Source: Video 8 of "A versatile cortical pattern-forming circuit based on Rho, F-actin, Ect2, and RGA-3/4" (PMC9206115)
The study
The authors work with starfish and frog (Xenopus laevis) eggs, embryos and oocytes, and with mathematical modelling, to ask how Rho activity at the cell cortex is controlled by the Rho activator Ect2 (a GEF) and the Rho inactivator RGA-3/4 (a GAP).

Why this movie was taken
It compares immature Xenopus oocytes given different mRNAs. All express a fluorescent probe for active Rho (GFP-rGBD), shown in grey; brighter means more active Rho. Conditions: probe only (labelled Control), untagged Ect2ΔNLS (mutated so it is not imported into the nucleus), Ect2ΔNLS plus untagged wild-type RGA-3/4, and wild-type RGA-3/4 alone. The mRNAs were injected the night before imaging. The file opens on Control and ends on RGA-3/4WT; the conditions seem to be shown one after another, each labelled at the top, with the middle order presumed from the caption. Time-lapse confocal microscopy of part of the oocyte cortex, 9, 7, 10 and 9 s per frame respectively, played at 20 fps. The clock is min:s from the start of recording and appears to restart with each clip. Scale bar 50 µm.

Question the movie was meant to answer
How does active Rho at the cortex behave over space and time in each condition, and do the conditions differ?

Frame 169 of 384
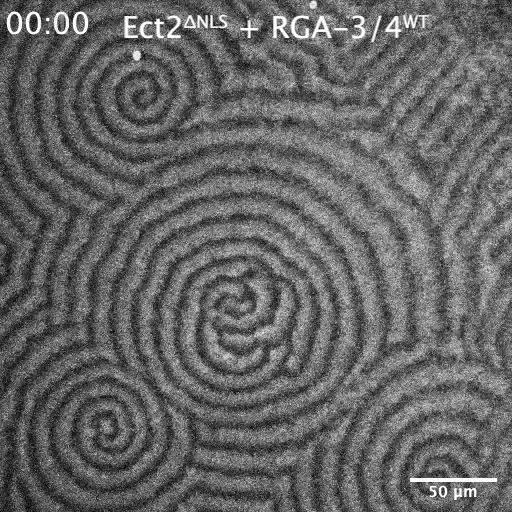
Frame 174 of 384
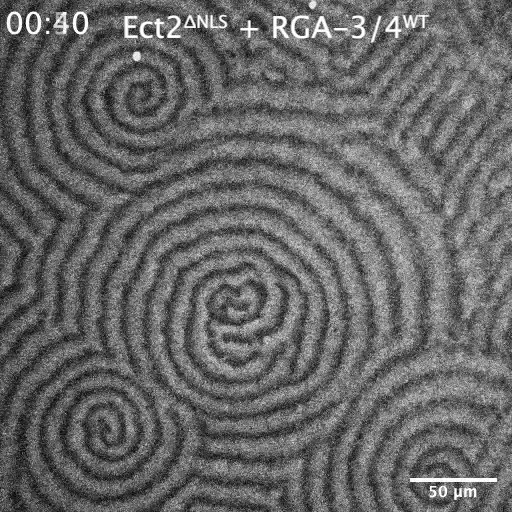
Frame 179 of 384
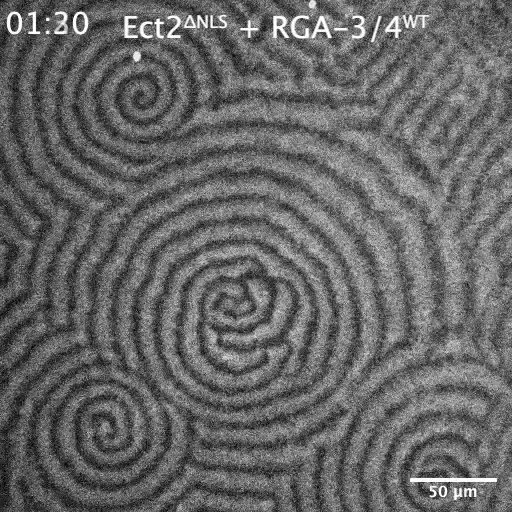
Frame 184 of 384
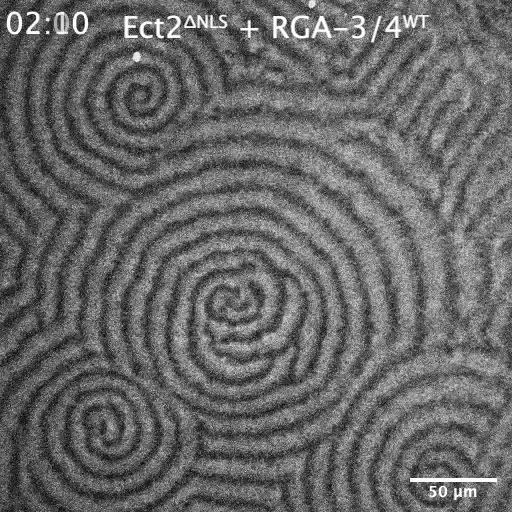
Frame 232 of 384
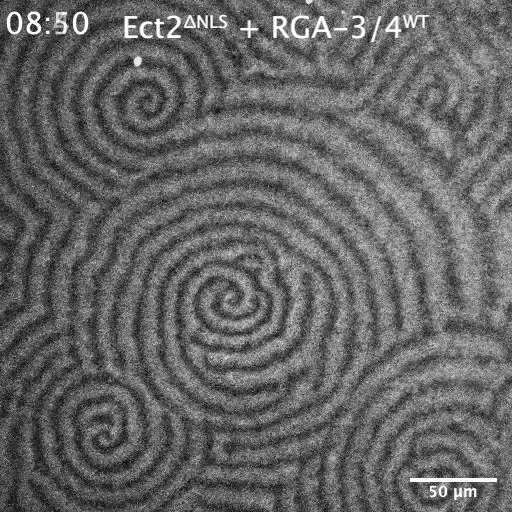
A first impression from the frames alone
Waves may be travelling Rho-off pulses in a cortex whose default state is Rho-on. Seen: where fronts are more widely spaced, right of the main core, the extra width appears to go mainly into the high-Rho bands. The low-Rho troughs stay narrow, and several end as free tips inside high-Rho cortex. The notes also found Rho high slightly longer than low. Established: in an ordinary excitable medium, a longer cycle mostly lengthens the resting phase. Inference: with excess Ect2 the cortex may rest near high Rho, so the propagating event would be inactivation (delayed RGA-3/4 action). That reverses the usual account of Rho bursts on a quiet background.

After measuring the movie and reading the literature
Slower Rho waves mostly lengthen the high-Rho phase
In this one frog oocyte, where Rho waves pass more slowly, about two thirds to three quarters of the extra time per cycle is spent with Rho high, but other oocytes differ and nothing here shows that the cortex rests in a Rho-on state.

What speaks against the idea comes first. Right of the main core the low-Rho troughs do widen, from 5.4 to 7.8 um, and the wide spacing is mostly faster travel, not a longer cycle. The waveform has no Rho-high plateau. Of three other frog movies, V10 shows no trend and V9 the reverse, with low-Rho time absorbing nearly all added period; only one V11 clip, a short colour-merge proxy, agrees. The decisive tests, local Rho activation versus inactivation and RGA-3/4 titration in the same cells, cannot be run from movies.

What holds is a timing asymmetry in one oocyte. High-Rho time exceeds low-Rho time at half height in 319 of 319 blocks and in 82% of 12,684 cycles, against 50% in a jittered symmetric null. When the cycle lengthens, 0.77 of the added time is high across blocks and 0.64 cycle by cycle, against 0.50 in the null. The absolute excess depends on a linear display, but the trend keeps its sign under all gammas tried. Brightness and period rise together, so regional dose or optics may contribute.

The best-supported cause, inferred, is position along the published feedback axis. Re-running the authors' equations, weak RGA-3/4 feedback (beta 0.03-0.10) makes longer cycles add mainly high-Rho time, near-equal sharing appears at 0.2, and at 0.4 and above low-Rho time dominates. That range would cover this oocyte, V10, V9 and starfish, although no feedback strength was measured in any of them. The authors already place frog oocytes near a high uniform Rho state.

This does not establish Rho-on rest. At beta 0.05 and above the uniform state is unstable, so the waves are not pulses on a resting background. Only at beta 0-0.03 does the model respond one-sidedly: direct Rho cuts launch a travelling dip and direct Rho increases up to fivefold do not. Strong F-actin removal also launches one, and a 20% Rho cut is enough, so this state is barely stable. Fig. S3A moreover shows bright Rho patches beside dark dormant cortex in an Ect2-only oocyte, the ordinary polarity.

The paper plots width and period by dose, with a ratio that looks constant by eye, and I found no low-phase or duty analysis. The result is a modest timing asymmetry in one cell that fits an existing model; inverted excitability is a model possibility, untested in oocytes.

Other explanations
1) True inverted excitability (stable Rho-on rest, travelling Rho-off pulse): about 12%. For: in the model at beta 0-0.03, cutting local Rho (x0.05-0.8) or raising F-actin (x1.3, x2) sent a dip along the line in every run, while raising active Rho x1.2-5 never did; V9 opens with a broad uniformly Rho-coloured area that later shows waves. Against: removing F-actin strongly (x0.3) also launched a dip, so the rule is not strictly 'inactivation only', and even a 20% Rho cut sufficed, so the state is barely stable; no plateau and no isolated dip in this clip; V9 and V10 have short high phases; Fig. S3A panel 5 shows bright Rho patches beside dark dormant cortex with Ect2 alone, the ordinary polarity.
2) Regional differences in protein dose, focus or optics: about 18% as main cause, probably a contributor. Brightness and period correlate 0.54 and speed rises 44%. Doppler shift from core drift is possible, not measured.
3) Probe saturation or display nonlinearity: about 10% as sole cause of the trend. It can explain the absolute excess; a global gamma does not remove the trend. Region-dependent saturation is not excluded.
4) Noise, jitter or smoothing: under 5%; synthetic and jittered nulls give 0.50. Frame blending was not simulated.

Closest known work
Nearest, opened: PMC9206115 (source). Same circuit, high uniform Rho state, frog at low feedback. Left as new: the measured split of added period in one oocyte, and my finding that its model predicts this split and, at beta 0-0.03, one-sided response to direct Rho perturbation. PMC8484676 (opened, passages around search words): model of starfish/frog Rho wave domains with excitable and oscillatory regimes set by feedback strength; no Rho-off pulse in the passages read. PMC4905281 (abstract only): waves initiated by autocatalytic Rho activation, the usual account. PMC10659369 and PMC12324453 (abstracts only): other GEF/GAP or artificial-cortex wave systems. A search for inverted cortical waves returned only neuroscience, so absence is weak evidence.

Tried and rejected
Skewness from smoothed signals dropped because smoothing flattens short waves more. A model run with the GAP term misread gave steady states unlike Fig. 7B and was discarded; a check returned nothing. Ring runs at 7 um in a check failed numerically and were redone in a check. The single-cycle test failed on a syntax error and was run in a check, giving a smaller share (0.64) than the block test (0.77). V8 Ect2-only (0.47, amplitude 12, 4.7 cycles) is too weak and short. V11 colours were not unmixed.

